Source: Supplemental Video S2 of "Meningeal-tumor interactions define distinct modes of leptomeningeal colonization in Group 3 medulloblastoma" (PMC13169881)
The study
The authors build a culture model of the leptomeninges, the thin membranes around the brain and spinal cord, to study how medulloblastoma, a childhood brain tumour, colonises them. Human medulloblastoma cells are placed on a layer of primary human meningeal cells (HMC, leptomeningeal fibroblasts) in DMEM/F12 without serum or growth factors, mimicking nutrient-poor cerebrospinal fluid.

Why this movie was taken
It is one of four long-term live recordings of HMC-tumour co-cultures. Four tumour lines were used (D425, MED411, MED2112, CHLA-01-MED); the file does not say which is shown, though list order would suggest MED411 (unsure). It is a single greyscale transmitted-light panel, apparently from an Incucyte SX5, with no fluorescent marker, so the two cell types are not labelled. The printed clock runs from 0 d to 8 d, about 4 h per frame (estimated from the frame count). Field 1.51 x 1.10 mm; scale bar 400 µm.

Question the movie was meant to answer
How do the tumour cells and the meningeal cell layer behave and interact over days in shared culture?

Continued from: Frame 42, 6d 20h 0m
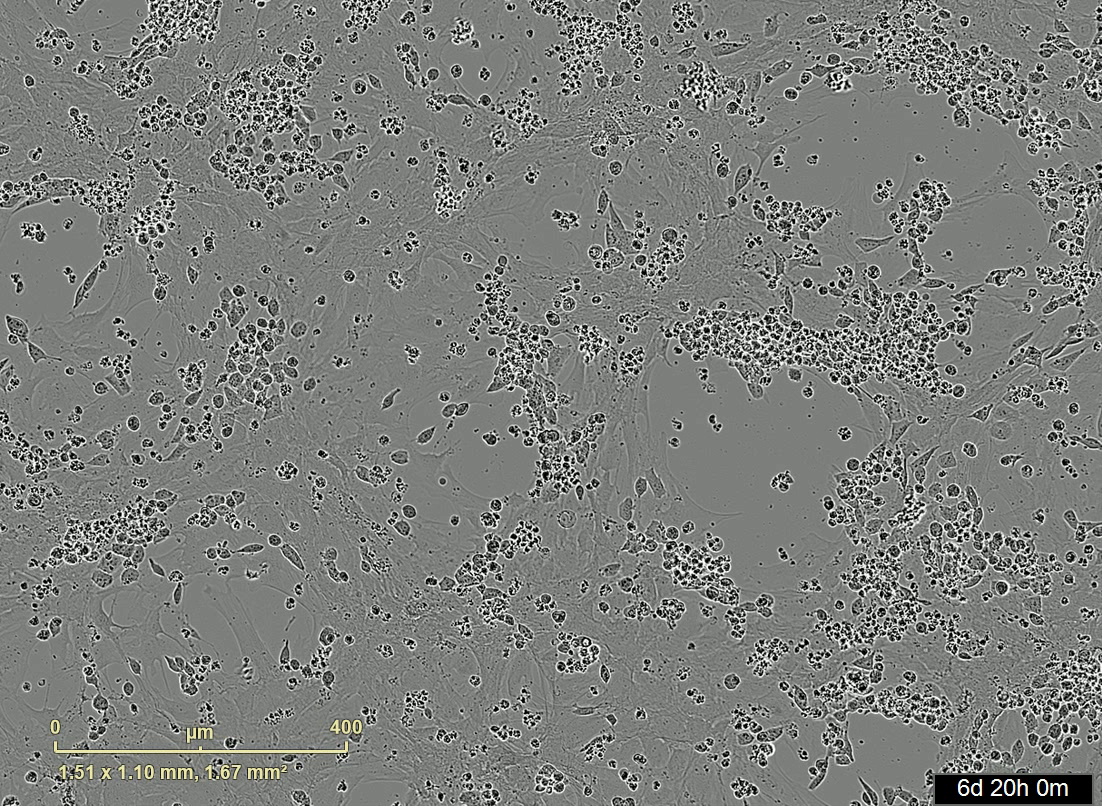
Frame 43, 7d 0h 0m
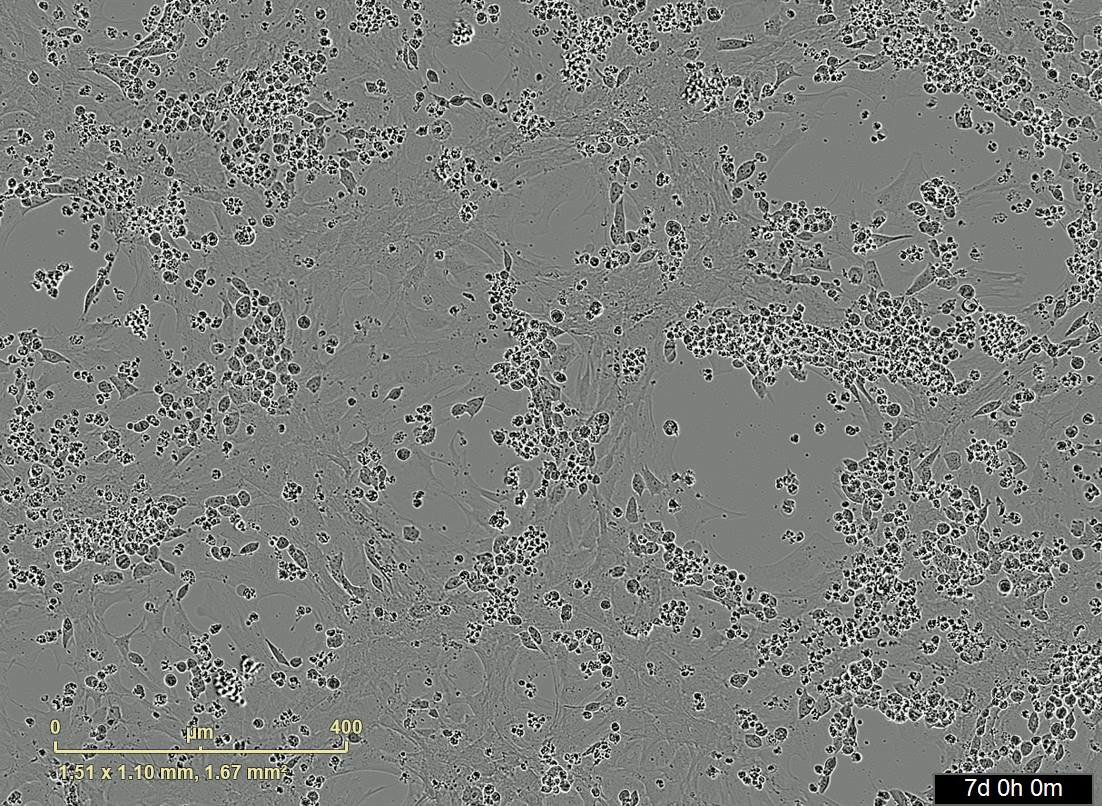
The tumour cells are regrouping fast, and much of that traffic is loosely attached material rather than growth. A tight ball of small, knobbly bodies now sits at the right-central island's right end, where only scattered cells lay 4 h ago. That is too quick for division, so an aggregate probably drifted in and settled. The strikingly refractile cluster in the lower-right patch has vanished in the same step and could be its source, and another refractile cluster has appeared at lower left. Loose aggregates are also redistributed wholesale in a sister culture at this moment, so handling of the plate probably moved them. The upper-left groups cover more ground too, as rounded and knobbly bodies settle among them. Compact-cell area jumps from about 43% to 46%, mostly by such arrivals.

In the upper-right gap, the clump's lower arm breaks up, leaving a compact knob above and separate cells below. Just below, a large round cell now shows a crescent-shaped inclusion.

The fibroblasts still spread. A broad, faint lamella is clearer at the lower edge of the main gap, and a streaked patch reaches into the upper-right gap, perhaps stress fibres or retraction fibres. The lone lobed clump persists, with more small bodies nearby.

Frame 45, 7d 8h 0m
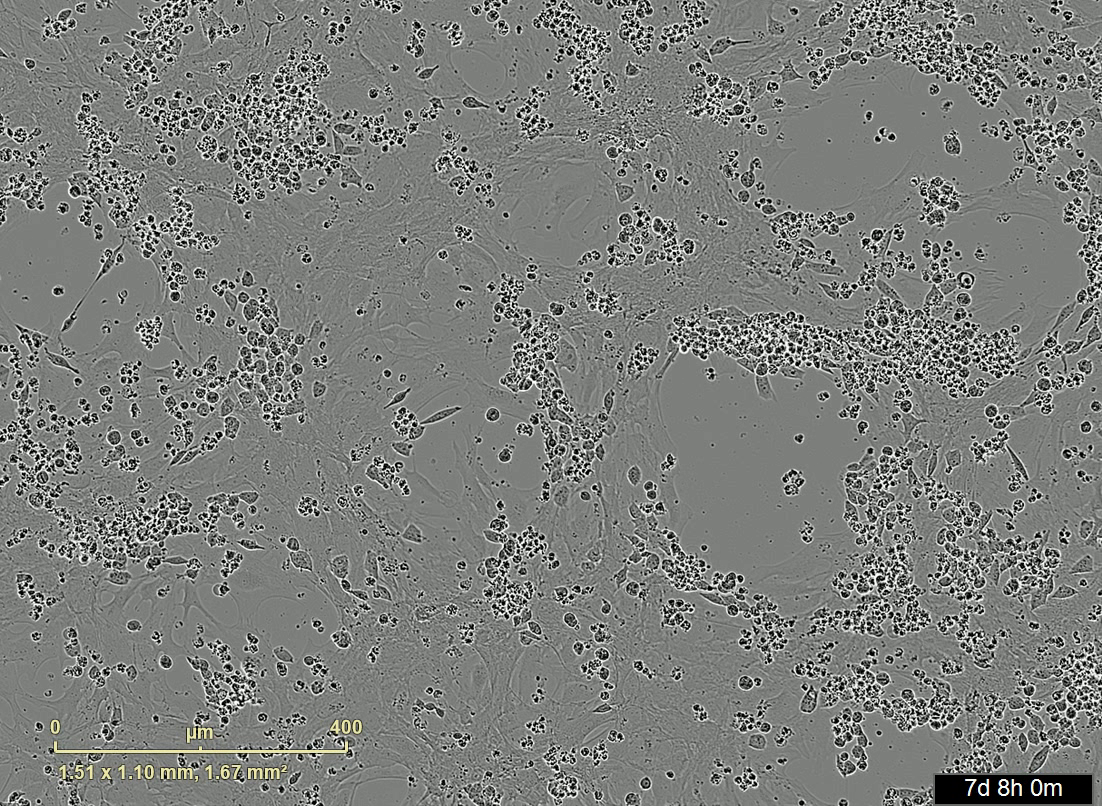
The tumour cells are folding loose aggregates into larger masses. The knobbly ball at the right-central island's right end abuts the island by 7d 4h and is absorbed into it by 7d 8h, which suggests that at least its surface cells adhere, although passively sticking dying cells could look the same. Below, the patch separates into two strands with bare fibroblast layer between them, while the spindle file above the central column gives way to a rounded cluster, fitting contraction.

At the left-edge opening, tumour-like cells instead stretch into a long, thin strand, so some remain motile and well anchored on open ground.

The refractile lower-left cluster dims but stays, so brightness alone does not predict detachment. A large round cell with a crescent-shaped inclusion persists by the upper-right gap, perhaps vacuolated or a cell-in-cell structure.

On the main gap's left side, the fibroblast's thin process is gone by 7d 4h, probably retracted, but the lower lamella persists. Net growth is not evident.

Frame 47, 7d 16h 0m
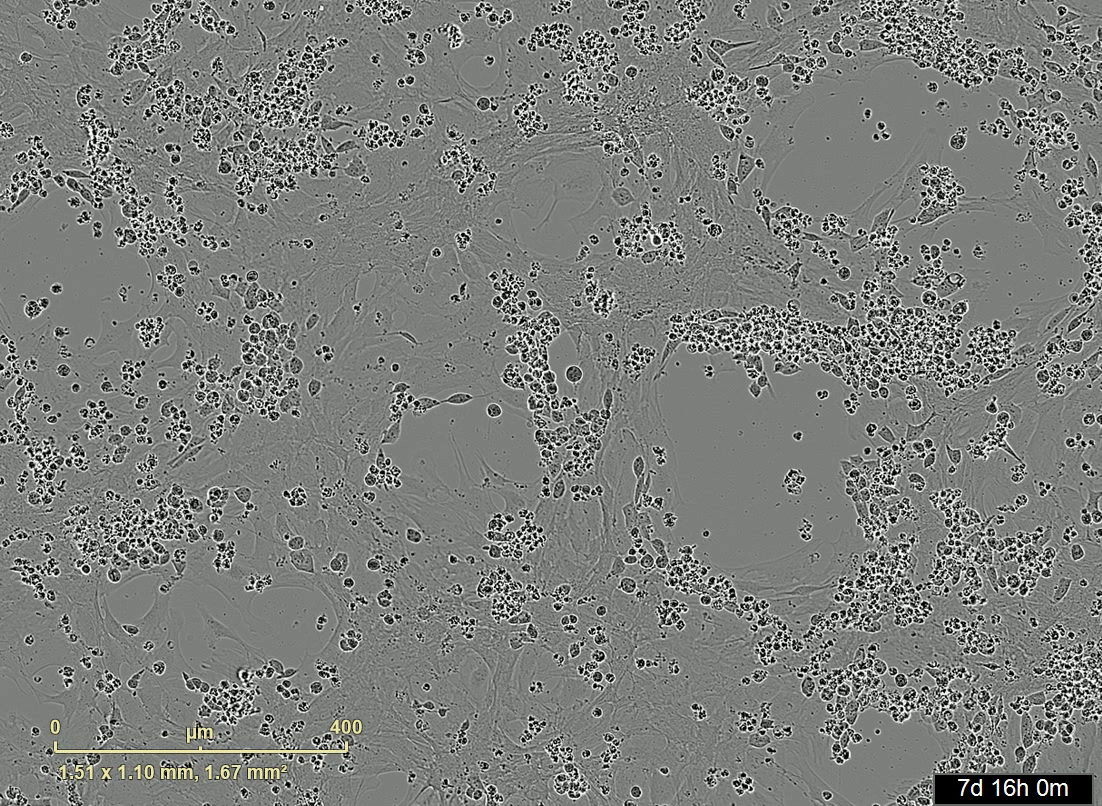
The fibroblasts are drawing their thin lamellae into narrower, tensioned forms. At the main gap's lower edge, the faint lamella gives way to a distinct elongated cell arched across the rim by 7d 16h. The lower-left opening gains smooth, curved margins as processes across it retract or thin. Actomyosin contraction between anchored ends fits both, so the layer remains mechanically active late in serum-free culture.

The tumour cells' contacts stay short-lived. The long strand in the left-edge opening is gone by 7d 12h, so its anchorage was weaker than I suggested. The ball at the right-central island's right end again has a clear cleft around it, so "absorbed" overstated what was probably loose contact. Spindle and rounded cells left of the central column, however, re-form a link.

Beside that column, a flat, angular cell appears to be replaced by a large round one by 7d 12h, still round 4 h later; detachment, injury or prolonged mitosis could explain it. Knobbly masses persist, and net growth is not evident.

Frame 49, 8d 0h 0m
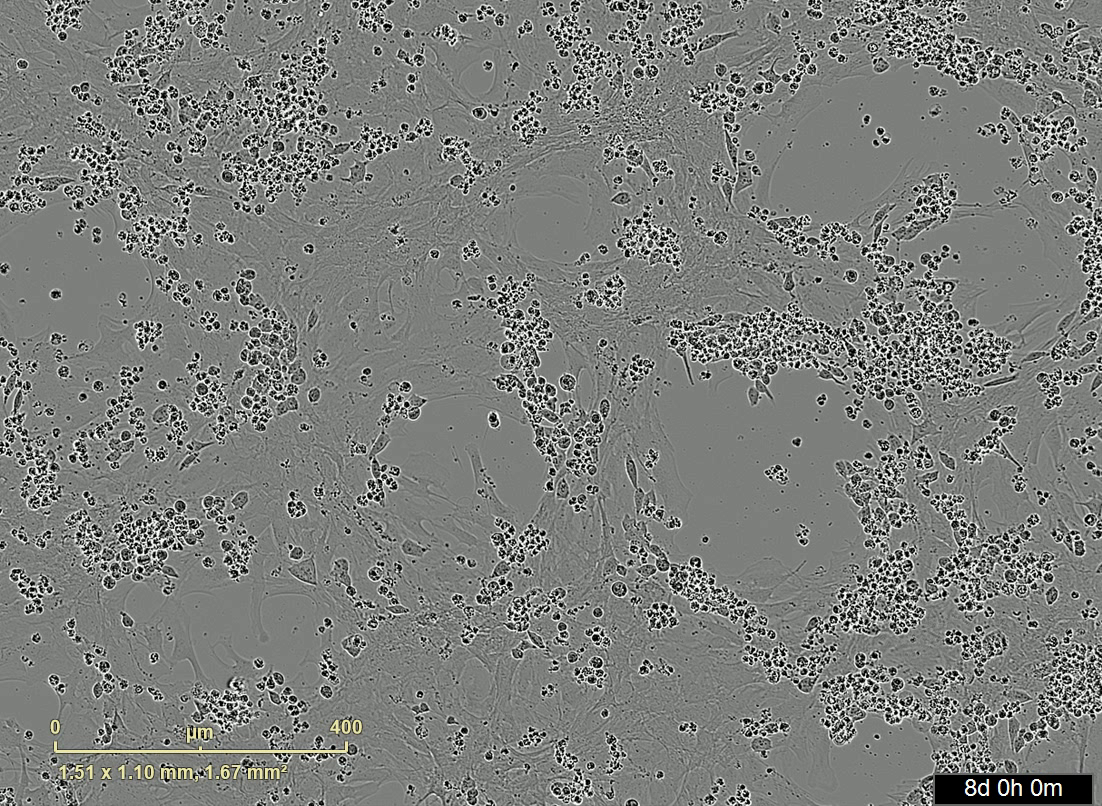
The fibroblasts can still re-spread after eight days without added serum. At the main gap's lower edge, the arched cell opens into a streaked fan by 7d 20h, then a broad, faint lamella, so the narrowing I described was reversible. Across the lower-left opening, a branched cell now reaches out with long processes. Repeated cycles of protrusion and actomyosin contraction probably keep these openings changing shape.

Left of the central column, a lone tumour-like cell that was smooth and round at 7d 16h is lobed by 7d 20h and shrunken and refractile by 8d 0h, the clearest sequence fitting apoptosis. The lone clump in the main gap also loosens into smaller bodies. The large round cell beside the column is still round, so it is more likely arrested or injured than in normal mitosis. The cell with the crescent inclusion has flattened, and a smaller ring persists at the same spot.

The tumour cells also remain motile in places: spindle cells extend beside the upper-right clump, while the link left of the central column shortens into a cluster.

The large islands persist beside an open but living fibroblast layer, and compact-cell area is level at about 43%. The movie supports durable attachment and early division, followed by a balance of regrouping and probable death; dependence on fibroblasts remains unproven.

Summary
Leptomeningeal fibroblasts provide a spread, contractile layer on which medulloblastoma cells settle; identities here rest on shape alone. Within about 4 h the presumptive fibroblasts re-spread from an open network into a thin, incomplete carpet, and many presumptive tumour cells changed from round to angular by 8 h. From about 1d 12h the tumour cells multiplied as well as gathered into islands. Four isolated cells in the upper-central layer became eight by 3d 0h and about fourteen by 4d 0h, roughly one division a day. Across the field, compact cells covered about 21% at 1d 12h, 35% at 4d 0h and 38% at 5d 8h. Growth then stalled, near 39% at 6d 4h, as knobbly, refractile bodies, probably partly apoptotic, filled island cores. From 3d 16h to 5d 20h tethers around the gaps formed, tightened and broke within hours, fitting contraction working against adhesion. Around 5d 4h, 6d 8h and 6d 20h–7d 0h loose clumps moved or vanished together with jumps in the sister cultures, so probable handling of the plate, not only biology, rearranged them. The fibroblasts stayed largely spread and were still re-extending lamellae at 8d 0h, although the large gaps widened.

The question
The movie answers it largely, within the limits of unlabelled cells. Tumour cells attach, divide, cluster and persist as islands on or beside the fibroblasts, as frames 3d 0h, 4d 0h, 5d 4h and 8d 0h show; the right-central island stays near the same place throughout. Net growth is clear from about 1d 12h to 5d, then reaches a plateau; later increases coincide with shifted material and partly reverse after 7d 0h. The field-wide gain is slower than the daily division seen in the sparse patch, which implies loss, compaction or slower cycling elsewhere. The fibroblast layer neither collapses generally nor is displaced wholesale, but it retracts locally around changing gaps. Without markers or single-culture controls, the movie cannot show preferential adhesion, trophic support or tumour-driven fibroblast change. In other work IGF1 is mitogenic for medulloblastoma lines in serum-free medium (PMC4891740), so such support is plausible but untested here.

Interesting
First, tumour groups shift from angular, spread cells (3d 16h) to compact, knobbly masses (6d 16h, 8d 0h), as net growth stalls. This could mean death in nutrient-poor cores, or live cells favouring cohesion over spreading. The shift is clear; its cause is uncertain. A few isolated cells do follow a rounding, lobing and shrinking course that fits apoptosis (7d 16h–8d 0h). Labelled tumour cells with caspase-3/7 and viability dyes, and replating of the clusters, would separate these.

Second, the gap below the right-central island roughly triples in cleared area from 4d 8h to 8d 0h, with smooth, curved margins. Fibroblast contraction is likely, with tumour pulling or local fibroblast loss possible; I am moderately confident of a mechanical cause. One sister culture also opens late gaps, while the other two show none as large, so tumour line or layer density may matter. Fibroblast-only cultures, traction-force imaging and low-dose blebbistatin would test it.

Third, a few large cells contain a rounded or crescent-shaped inclusion (around 4d 8h, 5d 20h and 7d 0h). The second one's dark body lay outside it by 6d 4h and the cell fragmented by 6d 16h, so that one was probably a neighbour on top, not a meal; the third shrank to a small ring by 8d 0h and may be a vacuole. Confidence is low. Two-colour labelling, membrane and lysosome dyes and confocal time-lapse would identify both partners and their fate.

